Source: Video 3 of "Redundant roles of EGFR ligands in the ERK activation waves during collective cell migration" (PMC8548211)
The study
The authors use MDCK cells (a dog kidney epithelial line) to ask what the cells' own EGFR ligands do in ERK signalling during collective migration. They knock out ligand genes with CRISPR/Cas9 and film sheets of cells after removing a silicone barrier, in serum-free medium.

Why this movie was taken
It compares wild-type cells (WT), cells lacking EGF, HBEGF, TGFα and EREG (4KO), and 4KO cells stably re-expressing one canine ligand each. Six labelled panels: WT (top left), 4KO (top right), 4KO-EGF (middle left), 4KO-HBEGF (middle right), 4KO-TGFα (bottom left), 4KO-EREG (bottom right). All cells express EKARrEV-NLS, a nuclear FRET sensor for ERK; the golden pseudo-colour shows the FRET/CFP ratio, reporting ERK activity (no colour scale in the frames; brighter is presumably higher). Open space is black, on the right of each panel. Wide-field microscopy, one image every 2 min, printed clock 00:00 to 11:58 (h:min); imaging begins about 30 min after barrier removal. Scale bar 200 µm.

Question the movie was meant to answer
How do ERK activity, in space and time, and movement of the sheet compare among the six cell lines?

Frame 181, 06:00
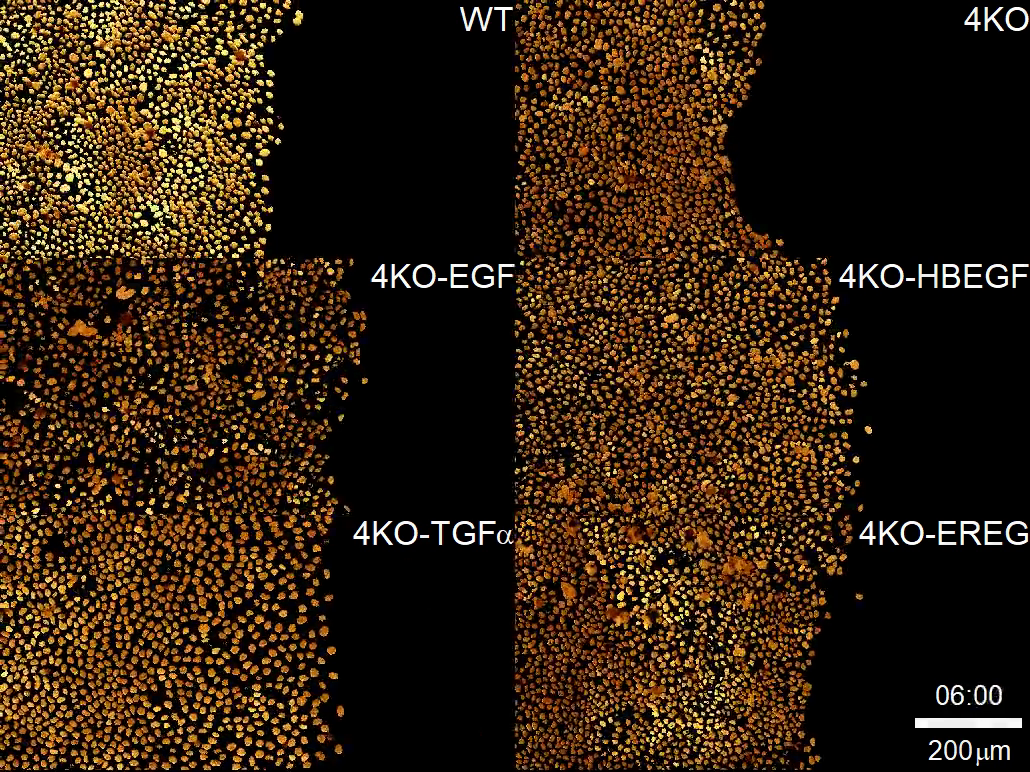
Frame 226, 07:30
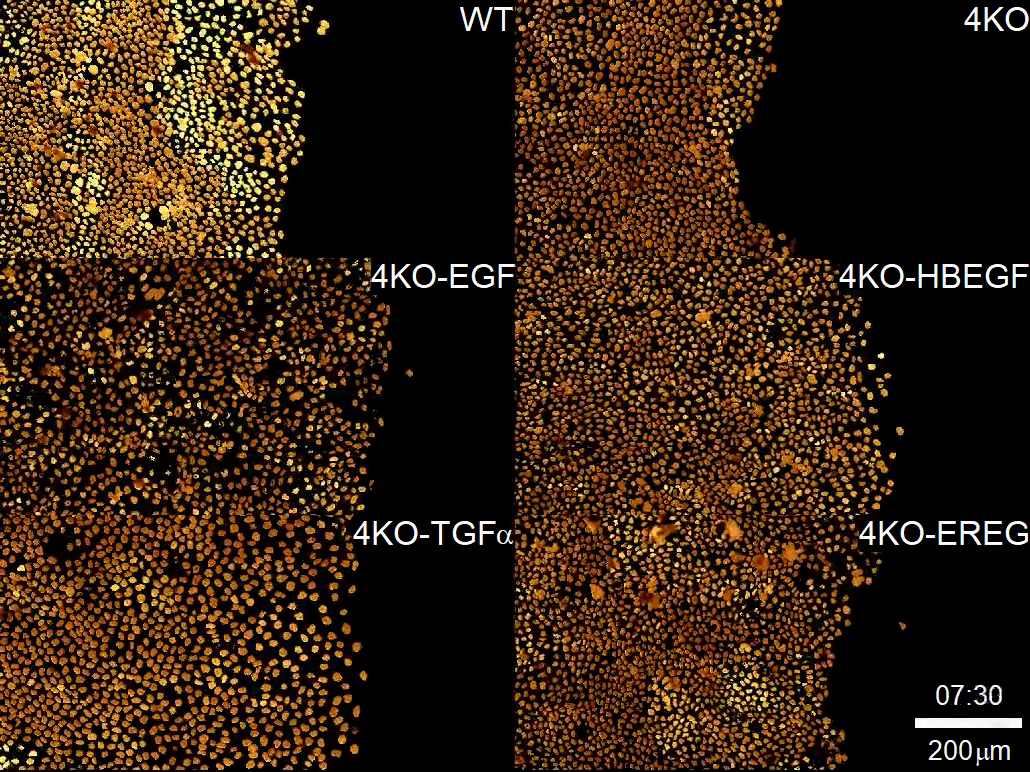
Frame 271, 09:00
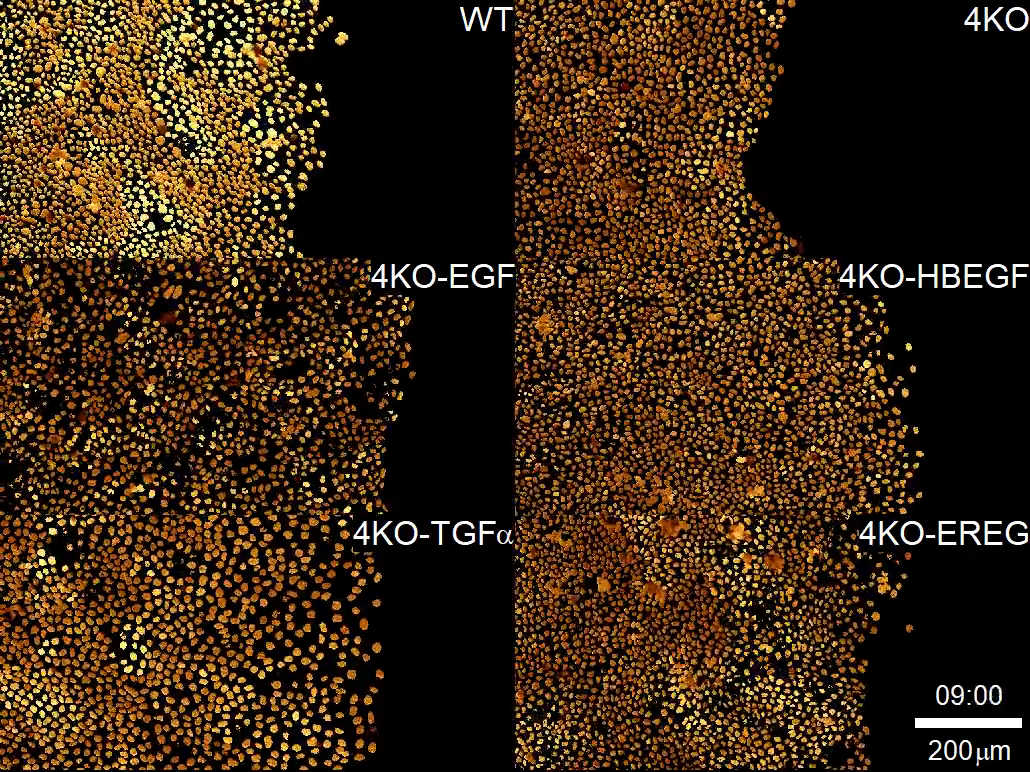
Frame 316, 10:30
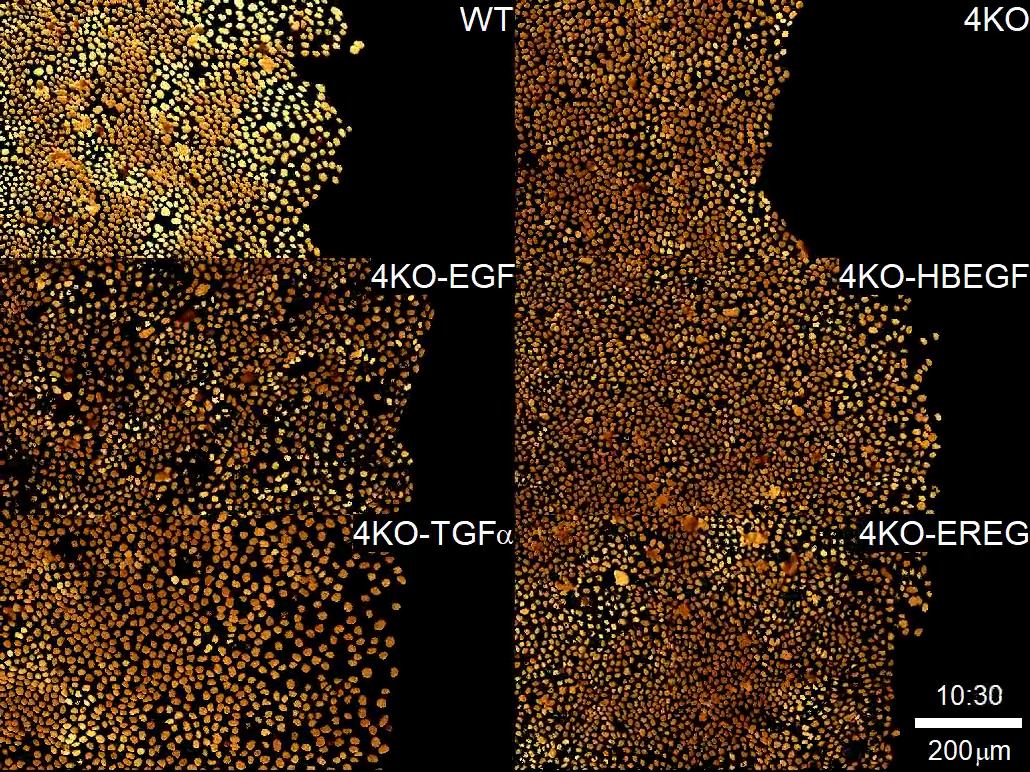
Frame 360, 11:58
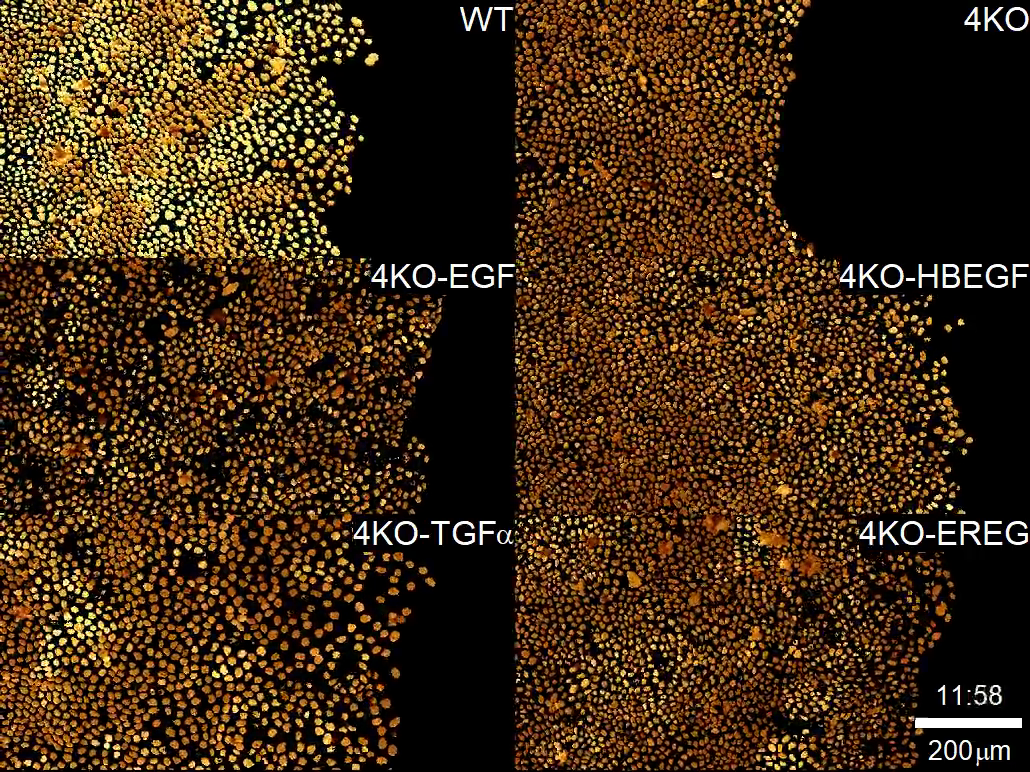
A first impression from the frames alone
TGFα sheets start new waves inside the sheet after hours of quiet. After the strong first wave decays, TGFα cells resume relay from about 08:12, starting in the interior instead of at the free edge. A cluster appears beside a gap at 09:00 and another just before 11:00, and both move deeper, away from the margin. This moves the pacemaker from the edge to internal sites, unlike EREG. Local ligand build-up, a gap acting as an internal edge, or a dying cell could trigger it.

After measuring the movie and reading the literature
Some late ERK waves appear inside TGFα-rescued sheets
In one filmed sheet of cells rescued with a single growth signal (TGFα), after about two quiet hours four late bursts of ERK activity first become visible 350-530 µm behind the moving edge while at least one other starts near the edge, but a faint link to the edge cannot be ruled out and the pattern is not shown to be special to TGFα.

What came out against the finding: the claim that late TGFα waves begin inside the sheet instead of at the edge is too strong, and its contrast with EREG is not supported. Of five late waves I followed, one traces to about 110 µm behind the edge, or to the edge at a lower threshold, and crosses the whole visible sheet. When interior activity peaks were chosen by one rule, an upstream link was detectable for 4 of 13 in TGFα, 6 of 14 in WT, 4 of 12 in EREG and 2 of 14 in EGF. The test therefore often misses links, and TGFα is not distinguished.

What is seen: in the single 4KO-TGFα panel a first wave sweeps in from the margin and fades by about 5.5 h. The interior is nearly silent until 7.5 h (0.3-1.7% of area raised, against 20% at 4 h), while the EREG panel keeps pulsing. Faint activity returns from about 7:20, before the reported 08:12. Four of the five late waves first become visible 350-530 µm behind the edge. The one reported just before 11:00 starts at about 10:22, 352 µm inside, at the same place across four threshold settings. The 09:00 cluster begins as one or two nuclei, becomes a ring and moves inward. None of the four has an upstream ridge above time-shifted controls, with fixed or free direction, whereas two of three points on the edge-linked wave do. At the loosest threshold all merge into one event from 131 µm, so a weak link remains possible. One further apparent interior start proved to belong to the edge-linked wave.

Cause is untested. Hole size is not unusual at any of five sites, the space at the 09:00 cluster opens during activation, and debris is enriched at one site of five. That site's onset also coincides with a sharpness step at frame 251 in five panels. There is no membrane or death marker.

The paper reports four waves 'from the leader cells' in 6-9 h in all three TGFα replicates and strong inward direction, without mapping starts, and notes random-direction waves far from leaders. Its example WT kymograph also draws waves from well inside. Focal ERK bursts are known in skin and around dying cells.

Best reading, about 55%: sporadic interior initiation mixed with edge initiation in one recovering sheet. It is a modest case of a known kind. The decisive missing test is to map starts in the other TGFα replicates, which are not among the movies.

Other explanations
1. Sub-threshold continuation of front waves that brightens only inside (about 30%). For: merging at +0.03; mildly raised nuclei up and to the right before B; low sensitivity of my test; one apparent interior start proved to be edge-linked. Against: no ridge for B or D in two tests.
2. Dying cell as trigger (about 10%; possible for A only). For: 7 fragment detections over 6 frames within 14 px of A, p about 0.026, uncorrected for 5 sites. Against: 0 fragments at the other 4 of 5 sites tested; debris near D is outside that radius and long-standing. Needed caspase marker: cannot be run.
3. Gap as an internal edge (about 5%). 0 of 5 sites have unusual hole size (random fractions 0.14-0.80); the space at B appears during or after activation. Only nuclei are labelled, so a dark area is not proven cell-free.
4. Artefact of the frame-251 step or panel edge: possible contribution to A's timing; under 5% for B and D, which lie mid-panel.
5. Uneven TGFα expression making hot spots: not testable. The line used pPBpuro-UbC-canisTGFα; clonality was not found in the passages read.

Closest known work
Nearest opened: PMC8548211 (source): waves in random directions remote from leaders. What is left as new: timing and position of late starts in one 4KO-TGFα sheet.
PMC4337632 (passages opened): skin SPREADs from a few cells, about 50 µm, 1.5 µm/min, EGFR-dependent, three from one spot. Same: focal starts. Differs: in vivo, small, radial.
PMC9499537 (passages opened): colonic monolayers, foci at apoptotic cells. Differs: caspase-dye evidence of trigger.
PMC11308913 (passages opened): apoptosis-induced waves in MCF10A; method also applied to MDCK. Differs: no migrating edge.
PMC11902151 (abstract only): theory with new-front spawning.

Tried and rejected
Interior-only origin (1 of 5 is edge-linked). Edge-only origin (not shown for B, D, N, A: 0 of 4 with upstream ridge, but low sensitivity). TGFα-specific lack of edge linkage (4/13 versus WT 6/14, EREG 4/12, EGF 2/14 linked: no difference shown). Gap as trigger (0 of 5 sites unusual). Death as general trigger (1 of 5 sites). EGF panel interior components (518 and 410 µm) as support: the first coincides with the frame-251 step, so not relied on. Thresholded start alone as proof: (86,226) shows it can mislead.

